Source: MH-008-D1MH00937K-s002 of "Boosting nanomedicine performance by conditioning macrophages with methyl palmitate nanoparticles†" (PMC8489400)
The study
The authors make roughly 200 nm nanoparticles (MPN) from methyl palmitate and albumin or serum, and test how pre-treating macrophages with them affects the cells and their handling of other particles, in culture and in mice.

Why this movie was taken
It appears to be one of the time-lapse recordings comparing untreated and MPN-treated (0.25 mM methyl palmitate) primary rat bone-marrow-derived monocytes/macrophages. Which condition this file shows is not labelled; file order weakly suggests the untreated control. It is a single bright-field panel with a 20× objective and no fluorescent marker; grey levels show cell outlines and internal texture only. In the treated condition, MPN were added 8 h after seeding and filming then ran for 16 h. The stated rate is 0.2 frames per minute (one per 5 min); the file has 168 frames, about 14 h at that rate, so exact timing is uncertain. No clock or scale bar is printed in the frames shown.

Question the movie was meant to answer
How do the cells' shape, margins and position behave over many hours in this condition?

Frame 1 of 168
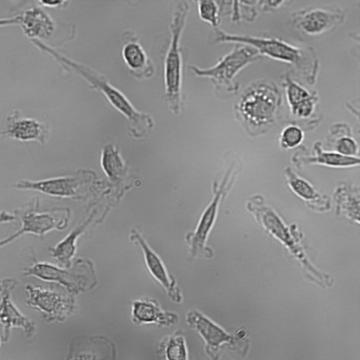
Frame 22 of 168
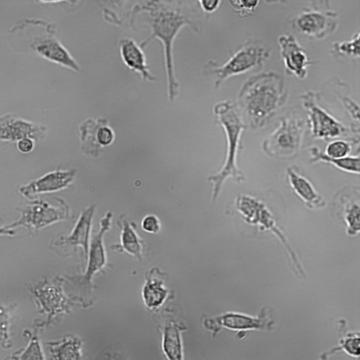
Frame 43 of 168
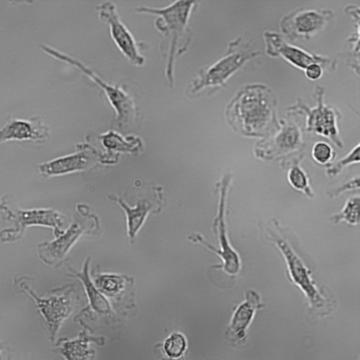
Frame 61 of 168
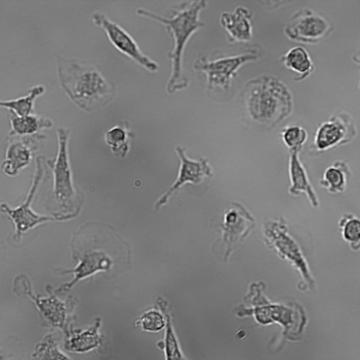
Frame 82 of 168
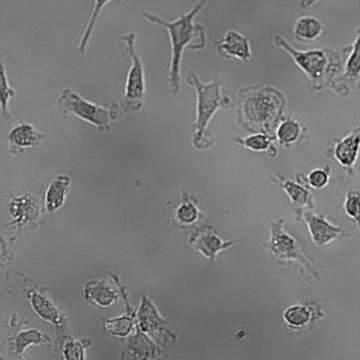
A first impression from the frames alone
Macrophages shift from long spindles and broad veils to compact forms while still ruffling and moving. Seen in frames: early fields hold many long spindles and wide lamellae, while late fields are mostly small compact or round cells with short ruffled skirts. The summary's measurement puts clearly elongated outlines at about 31% early and 3% late. Some cells still elongate or respread, so this is not simple arrest. The companion recording lacks the shift. Inference: adhesion or rear-front polarity may decline before protrusive activity does. Maturation, nanoparticle loading, medium depletion, light dose and turnover of cells through the field all remain possible.

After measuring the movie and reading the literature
Untreated macrophages become compact yet keep moving
In one field of untreated rat macrophages filmed for 14 to 16 hours, long and widely spread outlines became rarer and small compact ones commoner while the cells went on moving; what causes this is not known.

Three limits come first. There is one untreated field; the paper's other two are not supplied. No unilluminated or stained control exists, so no cause or mechanism can be tested. And the test for change inside single cells came out against the simple story: in linked outlines 197 entries to the compact state are balanced by 204 exits, and 64 tracks show no net shrinkage. Links break when cells change shape, so this is a weak test, but turnover is not excluded.

What is seen is clear. Long spindles and broad veils dominate early, and small compact cells with short ruffles dominate late. Compact outlines go from 55 of 555 to 172 of 459, and elongated ones from 98 of 555 to 23 of 459, between the first and last 28 frames. Excluding touching and edge cells, the refutation test named by the first reader, elongated outlines still fall from 41 of 135 to 9 of 167. Threshold, brightness and sharpness do not explain it. These are repeated outlines of about 30 cells at a time, not independent cells.

The cells do not stop. The median step is 8.0 pixels early and 8.9 late, though compact cells step somewhat less late than early, 7.2 against 9.2. Late compact cells still ruffle, and one spreads and is compact again a frame later. Entry to the compact state becomes commoner and exit rarer (43/778 to 82/469; 42/58 to 86/227). I first treated these rates as predicting the counts; that is nearly circular and I withdraw it.

Figure 4a shows that this field is the untreated control and s001 the treated one. Nanoparticles therefore do not cause the shift here. The first reader's claim that the companion lacks it is half right: treated cells also shrink and become compact (106/585 to 201/615), but stay elongated (97/585 to 120/615). A shared change of conditions, or time after seeding, is my preferred reading at about 50%. That elongation is lost only where cells keep moving is inference from two fields. Falling adhesion or polarity before protrusion is untested.

The paper merges all frames and gives one area per cell, so a control that changes during filming is not visible there; the supplement adds no shape time course. The nearest result I opened is that moving monocytes alternate between compact and spread forms. What remains as new is a slow drift in one untreated field, of modest interest. The other control fields and dark fields fixed at matched times would decide it.

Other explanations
1. Turnover or unequal movement of cell types through the field: cells per frame fall 33 to 27; linked switching has no net gain; tracks are short and many end at the edge (120, 124, 134 edge ends per third). Against: compact starts and ends are nearly equal (88/204 versus 80/208 in the last third), and reversible switching is seen. Not excluded; about 25% as main cause. 
2. Maturation or settling after seeding (filming from 8 h): not excluded; part of the 50% above, not separable from light, medium ageing or evaporation. Brightness drift is larger in the control field (139 to 116) than in the MPN field (142 to 135), which shows changing optical conditions but not their effect on cells. 
3. First reader's idea, adhesion or rear-front polarity declines before protrusion: about 15%. Persistent ruffles fit it; no marker, and no test of order was possible. 
4. Injury: a blebbing cell from about frame 138; most compact cells checked still ruffle. About 5%. 
5. Segmentation or focus artefact: thresholds, normalisation and isolated cells agree. About 5%. 
6. Nanoparticle loading: excluded for this field by Fig. 4a.

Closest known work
Nearest: PMC4848558 (opened, by passages): moving human monocytes switch between compact, fan-like and comma-like forms; ROCK inhibition elongates their rears. Same: a compact form is compatible with movement and switching is fast. Different: human monocytes, chemotaxis and inhibitors, no slow drift in the passages read. 
PMC11687909 (opened, by passages): mouse bone-marrow macrophages every 5 min for up to 3 h, shape classes linked to motility; shape taken from the first time step. 
PMC4509762 (opened, by passages): HDAC inhibition elongates bone-marrow macrophages over 11 days; opposite direction, drug-driven. 
PMC8489400 (source, opened): treated versus untreated motility only. 
PMC13328156 (not opened, abstract only): bright-field phototoxicity in ovarian follicles, a lead only. 
Left as new: the slow drift of one untreated field toward compact shapes, and its partial sharing with the treated field.

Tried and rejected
Component-level statistics were diluted by clumps; a first watershed split tails; a heavy version returned nothing. Net within-track shrinkage: not found in the control (n=64, p=0.97), found in the MPN movie (n=65, -0.55 log units per movie, p=0.0001; not significant for its 16 tracks of 40 or more frames, p=0.27). Rate-predicts-occupancy argument: withdrawn as circular after the ledger of starts, ends and switches. 'Companion lacks the shift': wrong for area and compactness, right for elongation. Unchanged motility of compact cells: not supported, their step falls 9.2 to 7.2 px. Literature searches for M-CSF loss, phototoxicity and spontaneous rounding gave no direct match.

